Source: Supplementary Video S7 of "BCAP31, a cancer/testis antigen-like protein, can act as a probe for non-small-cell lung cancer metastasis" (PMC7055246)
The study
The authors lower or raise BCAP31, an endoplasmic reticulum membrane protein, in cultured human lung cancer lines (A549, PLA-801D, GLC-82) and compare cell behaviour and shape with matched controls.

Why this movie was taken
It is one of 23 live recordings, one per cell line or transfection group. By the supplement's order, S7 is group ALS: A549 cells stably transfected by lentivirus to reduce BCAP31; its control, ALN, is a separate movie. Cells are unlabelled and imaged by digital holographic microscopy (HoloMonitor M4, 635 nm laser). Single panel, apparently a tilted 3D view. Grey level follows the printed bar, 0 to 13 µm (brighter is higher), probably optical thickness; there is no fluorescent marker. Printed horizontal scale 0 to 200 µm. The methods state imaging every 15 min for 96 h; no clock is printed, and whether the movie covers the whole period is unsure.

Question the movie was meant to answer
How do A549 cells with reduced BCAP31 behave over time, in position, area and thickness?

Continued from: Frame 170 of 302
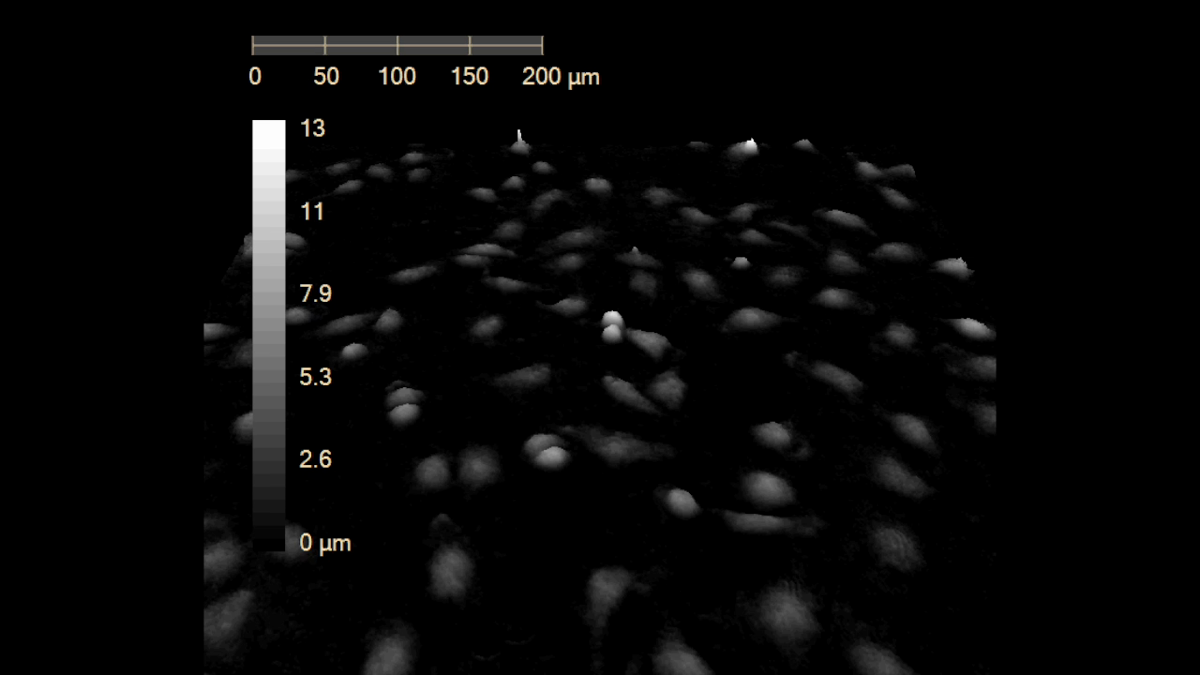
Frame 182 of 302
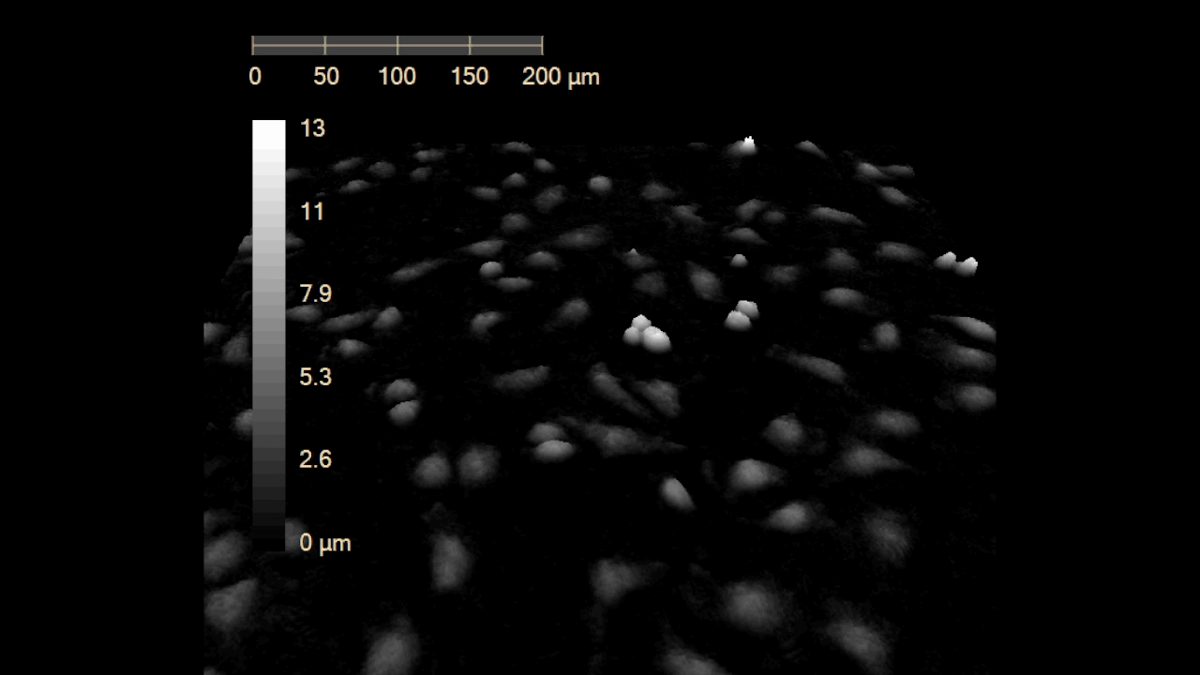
Mitosis continues across the population, and two cells go from spread to divided within the interval. A broad cell to the right of the central pair gathers into a tall dome, then splits into two touching bodies. A cell near the right margin thickens and becomes two bright bodies in the same order. Both were attached and low beforehand, so prompt mitotic rounding and cytokinesis remain possible with BCAP31 lowered.

The central trio is not a three-way division: two bodies are the existing daughters, and the larger third is their formerly spread neighbour, which rounded up against them. It is probably entering mitosis, but has not split.

The older touching pairs at the left and centre remain together with little spreading, though the central one has dimmed slightly. At the front right, the spindle-shaped cell shortens into a thicker mound while its probable sister stays compact. A nearby cell extends a thin fringe and then largely withdraws it, suggesting transient lamellar protrusion rather than steady spreading.

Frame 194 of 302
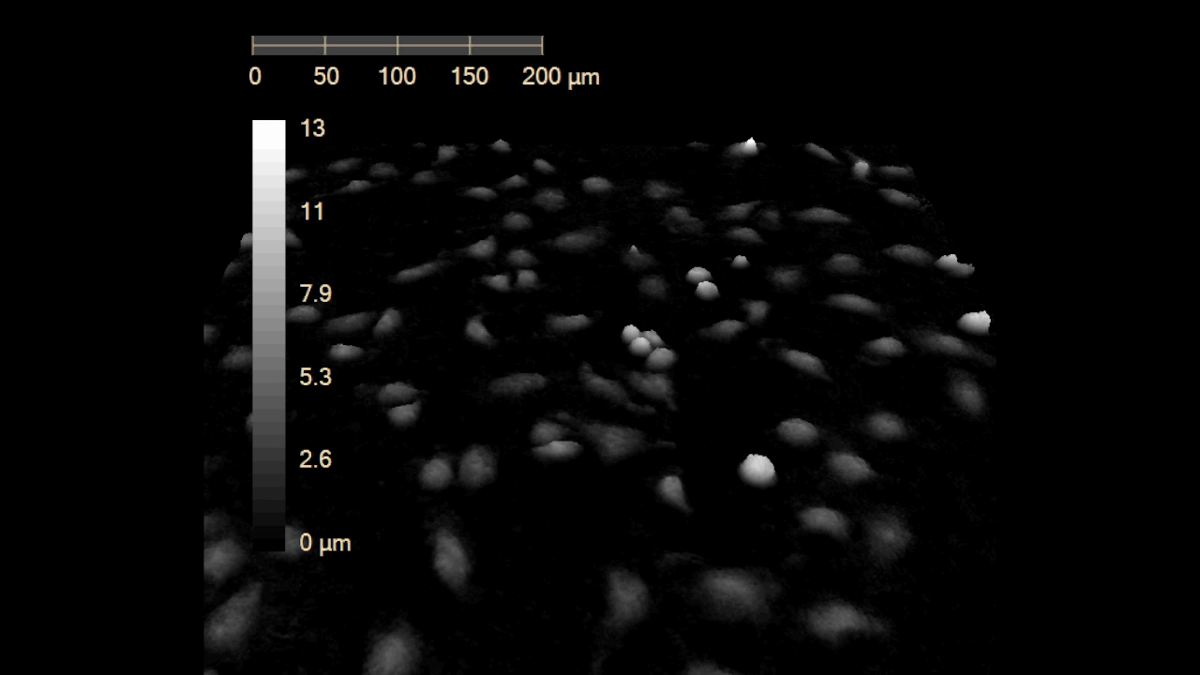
Mitosis continues, and the rounded third cell of the central cluster completes division early in the interval. The four touching bodies are therefore two sister pairs from separate divisions, and they begin to lower unevenly. Behind them, a low spindle-shaped cell rounds into a dome and splits by the end, so mitotic entry and cytokinesis again proceed promptly.

The daughters just to the right of the cluster flatten, elongate and separate within this interval, whereas the older left and front-centre pairs still touch. Respreading time therefore varies widely between sister pairs in this one population, probably through differences in adhesion rebuilding or cortical relaxation, and need not reflect BCAP31 loss.

At the front right, a moderately spread cell draws in its fringe and becomes a tall dome that thickens further without splitting. It is probably entering mitosis, as may be a cell thickening at the right margin. The compact cell to the dome's left lowers and tapers, suggesting renewed attachment rather than detachment or division.

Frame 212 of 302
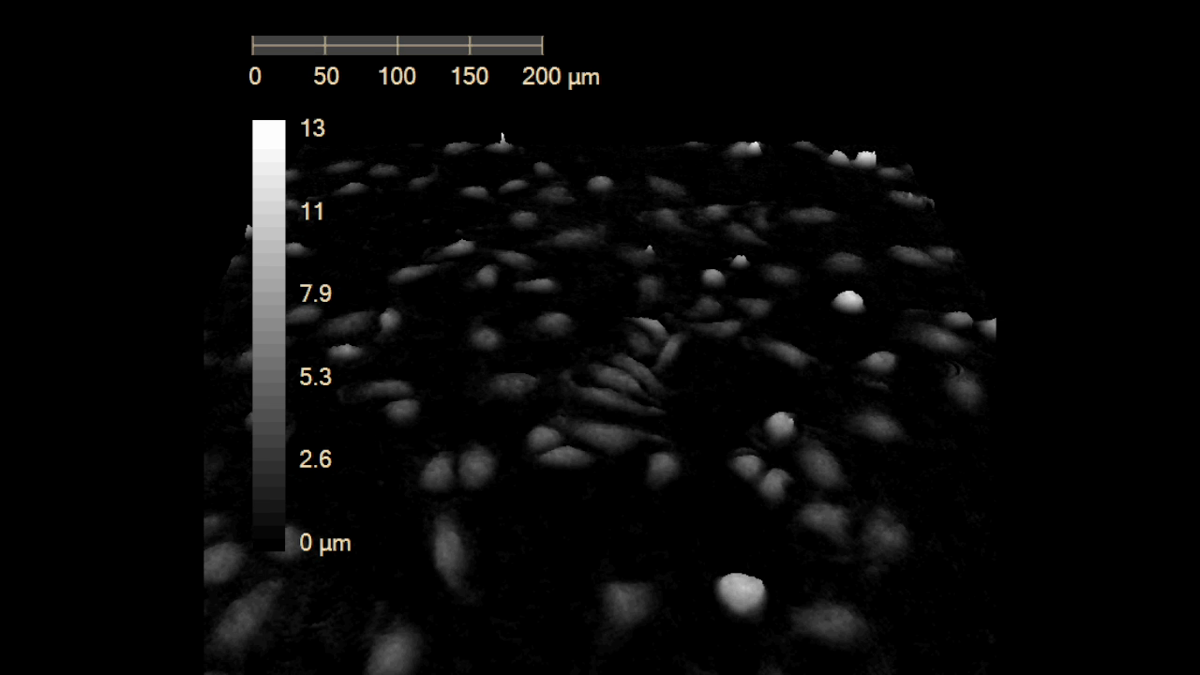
Several cells move through mitosis while earlier daughters rebuild their attachment. The tall front-right dome splits early into two touching bodies, confirming that it was mitotic; they soon lower and put out a thin fringe. The thick cell at the right margin also becomes two bodies, which then lower.

Three more cells are probably entering division. The broad, low cell at the front gathers into one of the tallest domes between successive distinct images, while a spread cell farther back right thickens in steps. A third, just behind the new front-right pair, rounds up with a thin crescent beside it, perhaps a retracting edge or fibre. None has split.

The four central daughters flatten and elongate, most packing beside spread neighbours with their long axes roughly parallel. Crowding and contact guidance could produce this local alignment; it need not mean firm cell–cell adhesion. One of the long-touching left daughters finally elongates, so its respreading was delayed rather than lost. The pair behind the cluster separates unevenly, one sister staying compact.

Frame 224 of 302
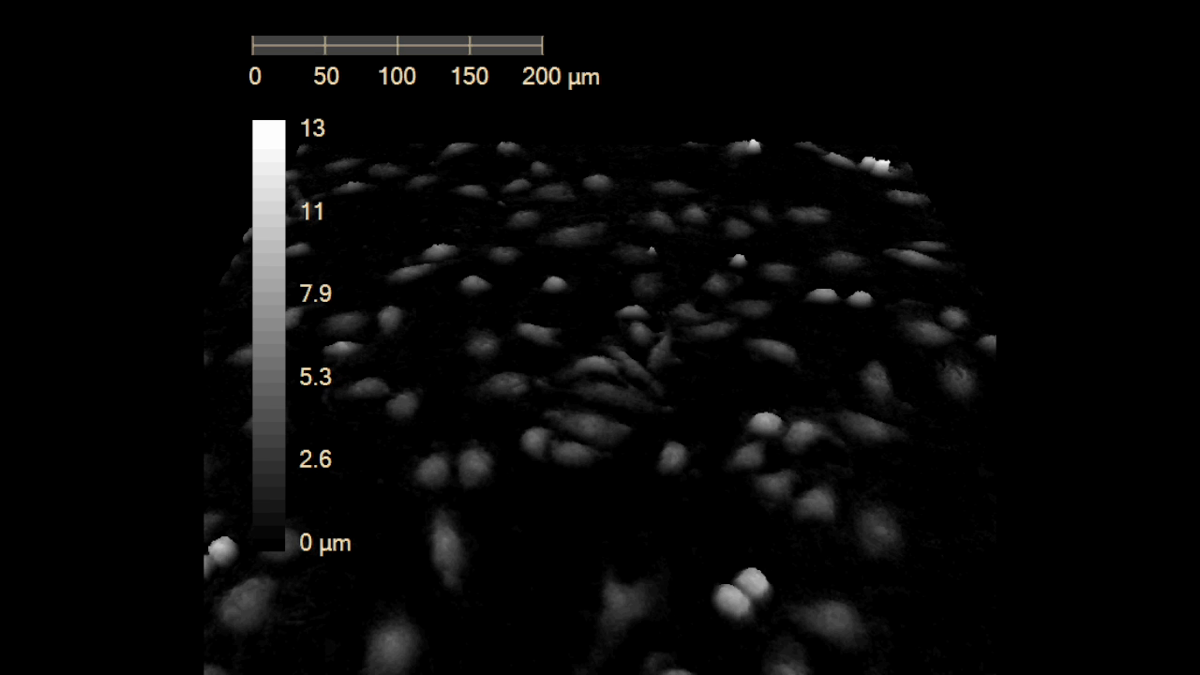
Two of the three cells that had rounded up complete division, at different times. The one farther back on the right splits first, and by the end its daughters have parted and lowered, consistent with cortical relaxation and early respreading. The tall front dome stays single longer, then becomes two similar, touching bodies, so it too was mitotic. The third, behind the front-right pair, loses its crescent but remains one compact body; delayed mitosis or weak attachment is possible.

The front-right daughters lower and become angular as they separate, suggesting that they are rebuilding adhesions and pushing out edges. At the near-left margin, a low cell becomes a bright dome; a second body now lies beside it, but the field edge hides whether it divided. Two cells at mid-left also compact, perhaps contracting or entering mitosis.

The central cells stay packed and roughly parallel. Of the front-centre sisters, one is elongated and the other still rounded, so recovery after division remains uneven even within a pair. The two quiet mounds side by side at left centre are a different case: they have sat there since the first frame without dividing, so they are interphase neighbours and not slow daughters.

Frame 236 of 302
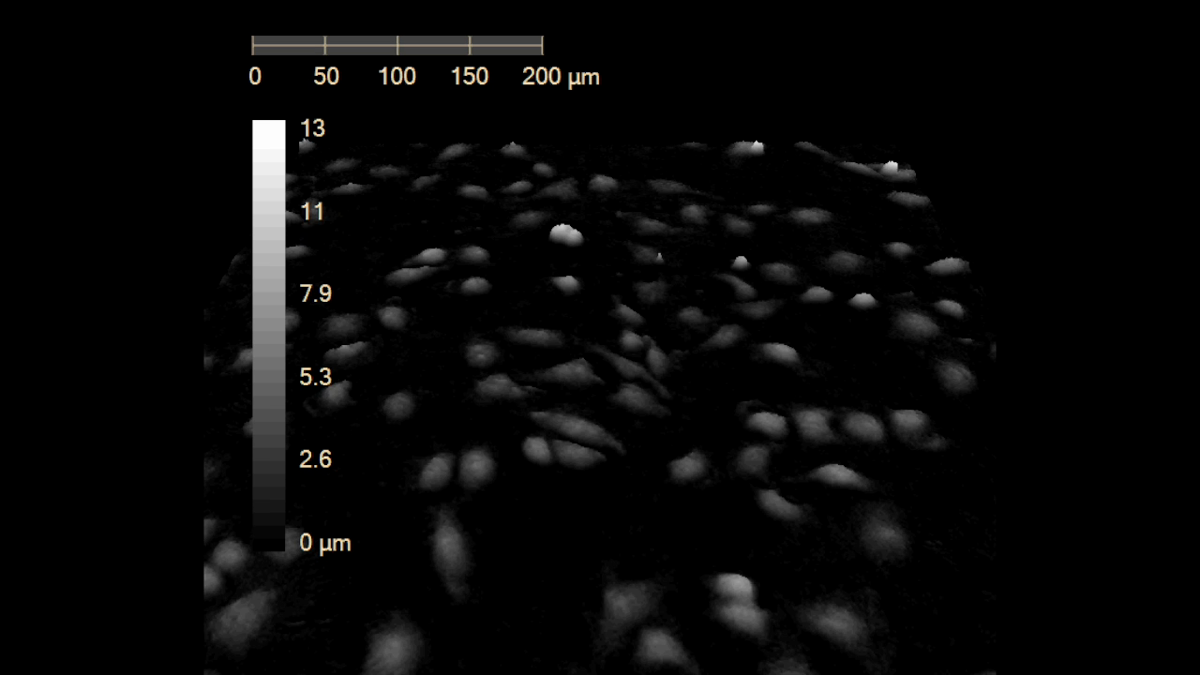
The population is still dividing while recent daughters re-attach. Toward the back left, a low, elongated cell gathers into a thick dome and by the end shows two bright, touching lobes, so mitotic entry and cytokinesis again follow closely. The front daughters stay in contact but shift around each other and lower, especially the nearer one, suggesting cortical relaxation. Two lower bodies at the near-left margin now make a division there more likely.

The compact cell behind the front-right pair lowers without splitting and regains a thin crescent at its rear. This weakens the mitotic reading; temporary contraction followed by renewed spreading fits better. It now heads a row of four cells that formed by convergence, not division: an elongated neighbour shortens while another crawls in from behind.

The front-right daughters elongate and draw out tapered ends as they part, consistent with a return to polarised migration. The front-centre sisters still differ, one rounded and one elongated although born together, so post-mitotic recovery varies even within a pair.

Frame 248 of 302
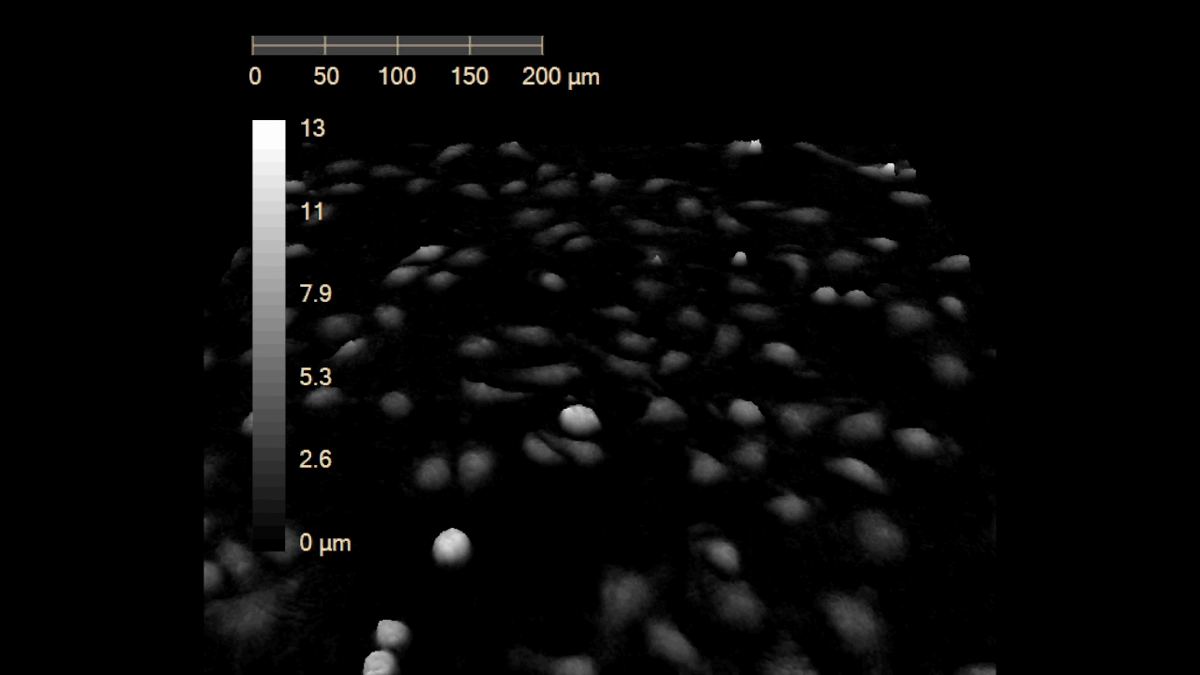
Mitotic entry continues, with three cells rounding at different times while earlier daughters re-attach. At the near-left edge, a broad mound first becomes a tall oval, then two thick, touching bodies, so it completes cytokinesis. Two elongated cells, one in the central packed group and one farther forward, stay low until late, then pull into tall domes between successive distinct images. Neither has split. This abrupt shortening fits adhesion release and cortical actomyosin tension at mitotic entry, and shows that packing beside neighbours does not prevent rounding.

The back-left pair drops to two low bodies early, confirming that division and suggesting quick cortical relaxation. The front daughters separate more gradually: one flattens, while the other stays compact with a thin, curved fringe, probably a lamella. The rounded front-centre sister at last elongates beside its twin, so its respreading was delayed rather than lost.

The row of four loosens as its members broaden and drift apart, so that contact was transient, consistent with weak cohesion. At the right, the two daughters of the earlier back-right dome, which had drifted apart, come close together again while still compact.

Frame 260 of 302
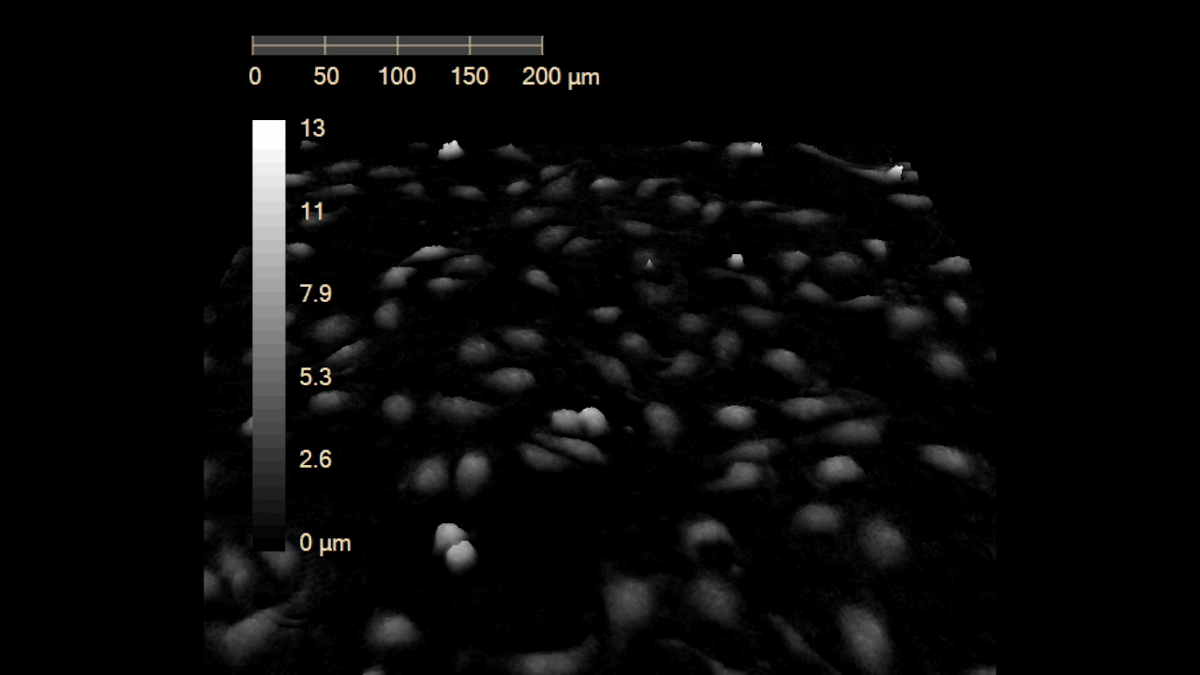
Both cells that had just rounded complete cytokinesis early in the interval: the central dome and the one farther forward each become two thick, touching bodies, confirming that both were mitotic. The central daughters begin to lower by the end, one ahead of the other, while the forward pair stays tall. The near-left daughters recover faster, with the fully visible one dropping to a low, broad mound almost at once, consistent with rapid cortical relaxation and renewed adhesion. A cell at the back edge thickens abruptly and is probably entering mitosis, though the oblique view hides any split.

At the right, the two sisters from the earlier back-right division flatten and elongate together, so they stayed compact for several recorded images after parting before they spread again.

Cells at the front right remodel without dividing. Two become roughly parallel spindles, another shortens into a mound, and a neighbour extends then withdraws a taper, suggesting repeated protrusion and contraction. The two neighbouring mounds at left centre, in place since the start, remain undivided.

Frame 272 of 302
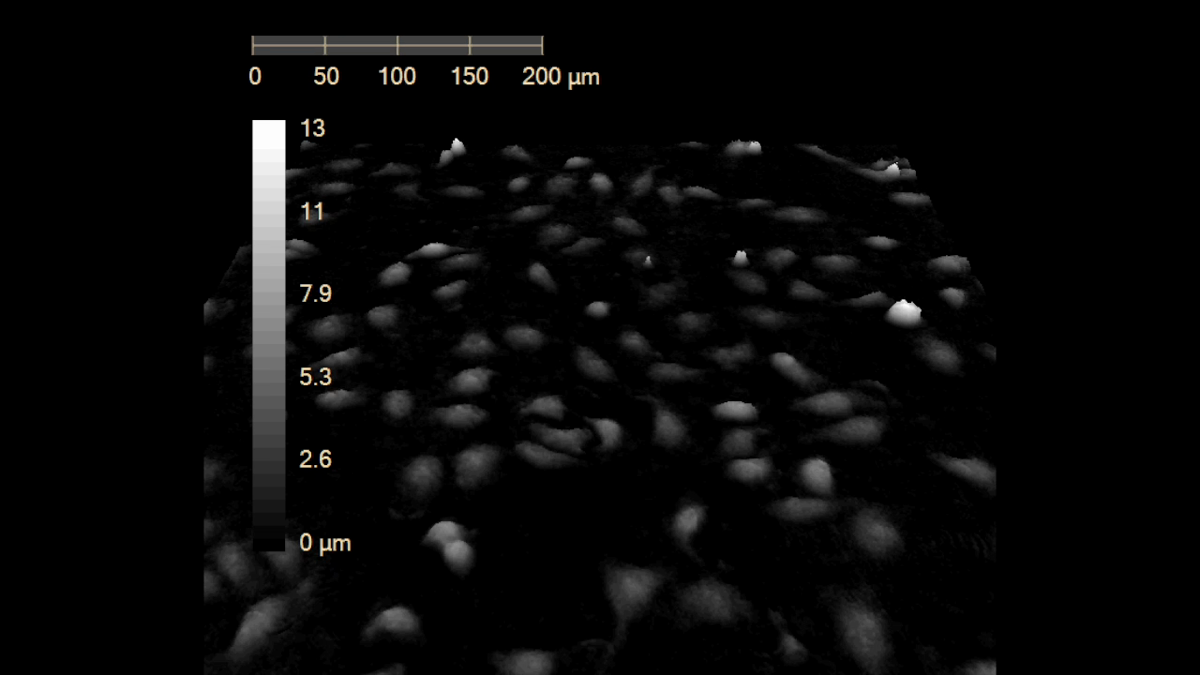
Division and recovery run side by side. At the right, a broad, low cell pulls abruptly into one of the tallest domes in the field and stays a single body, so it is probably rounding for mitosis. The back-edge cell that had thickened now shows two adjoining peaks, which favours division, though the oblique view leaves this less certain.

The central daughters lower early, then broaden and bend around their packed neighbours, consistent with cortical relaxation and respreading into limited space. The forward pair lags: its cells dim only slightly and still touch, despite open surface nearby, so free space alone does not set respreading time.

The front daughter with the curved fringe gathers that edge into a narrow tail and becomes a compact teardrop. The probable lamella was therefore transient, and the cell may be repolarising to crawl. A broad neighbour becomes triangular with a thin process, while two cells farther back elongate, as expected from continuing actin-driven remodelling.

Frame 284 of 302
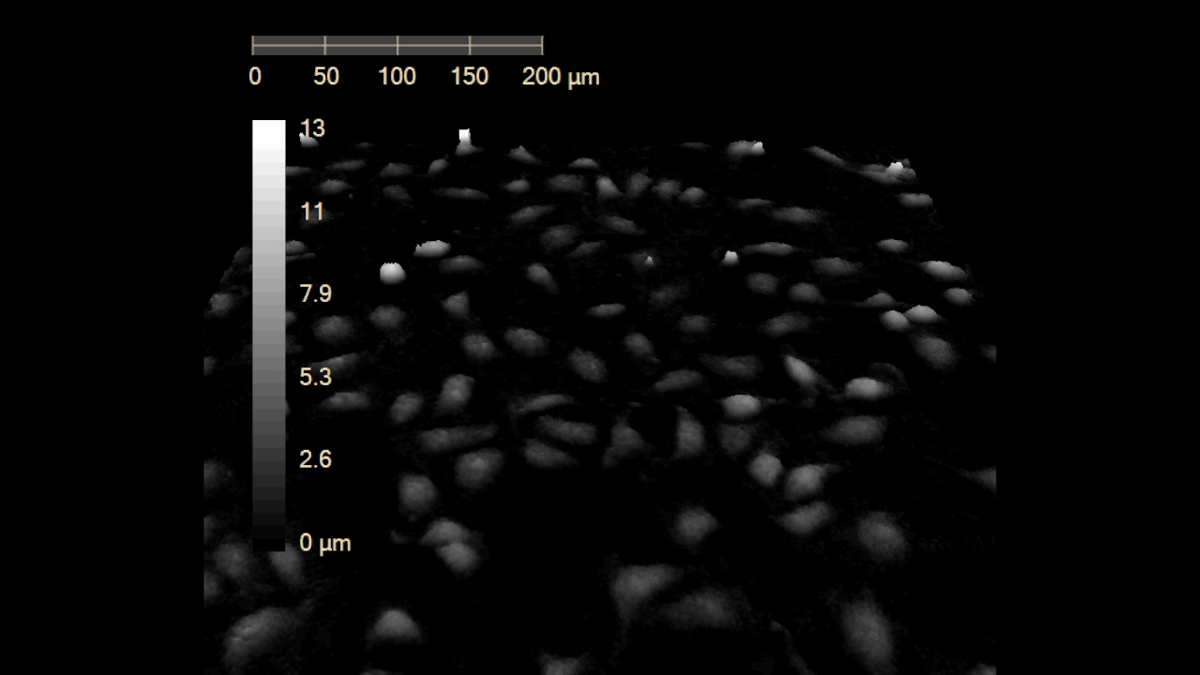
Division continues at the right, where the tall dome splits into two thick, touching bodies by mid-interval, confirming that it was mitotic. Both lower and start to part by the end, consistent with prompt cortical relaxation. At the back left, a moderately low cell becomes a very thick, compact dome only late, so it is probably entering mitosis. The clipped peak at the back edge cannot be interpreted.

The slower forward pair finally lowers clearly, and a thin process lies beside it, so respreading was delayed rather than blocked. The teardrop cell loses its tail and broadens into a low mound; this weakens my suggestion that it was repolarising to crawl and fits renewed spreading better.

The central daughters uncurl as the packed group loosens, and one moves away and becomes angular, again suggesting weak cohesion. At the right, an elongated cell draws in one end and thickens while its opposite side keeps a thin, curved fringe, consistent with rear contraction during crawling or early mitotic rounding.

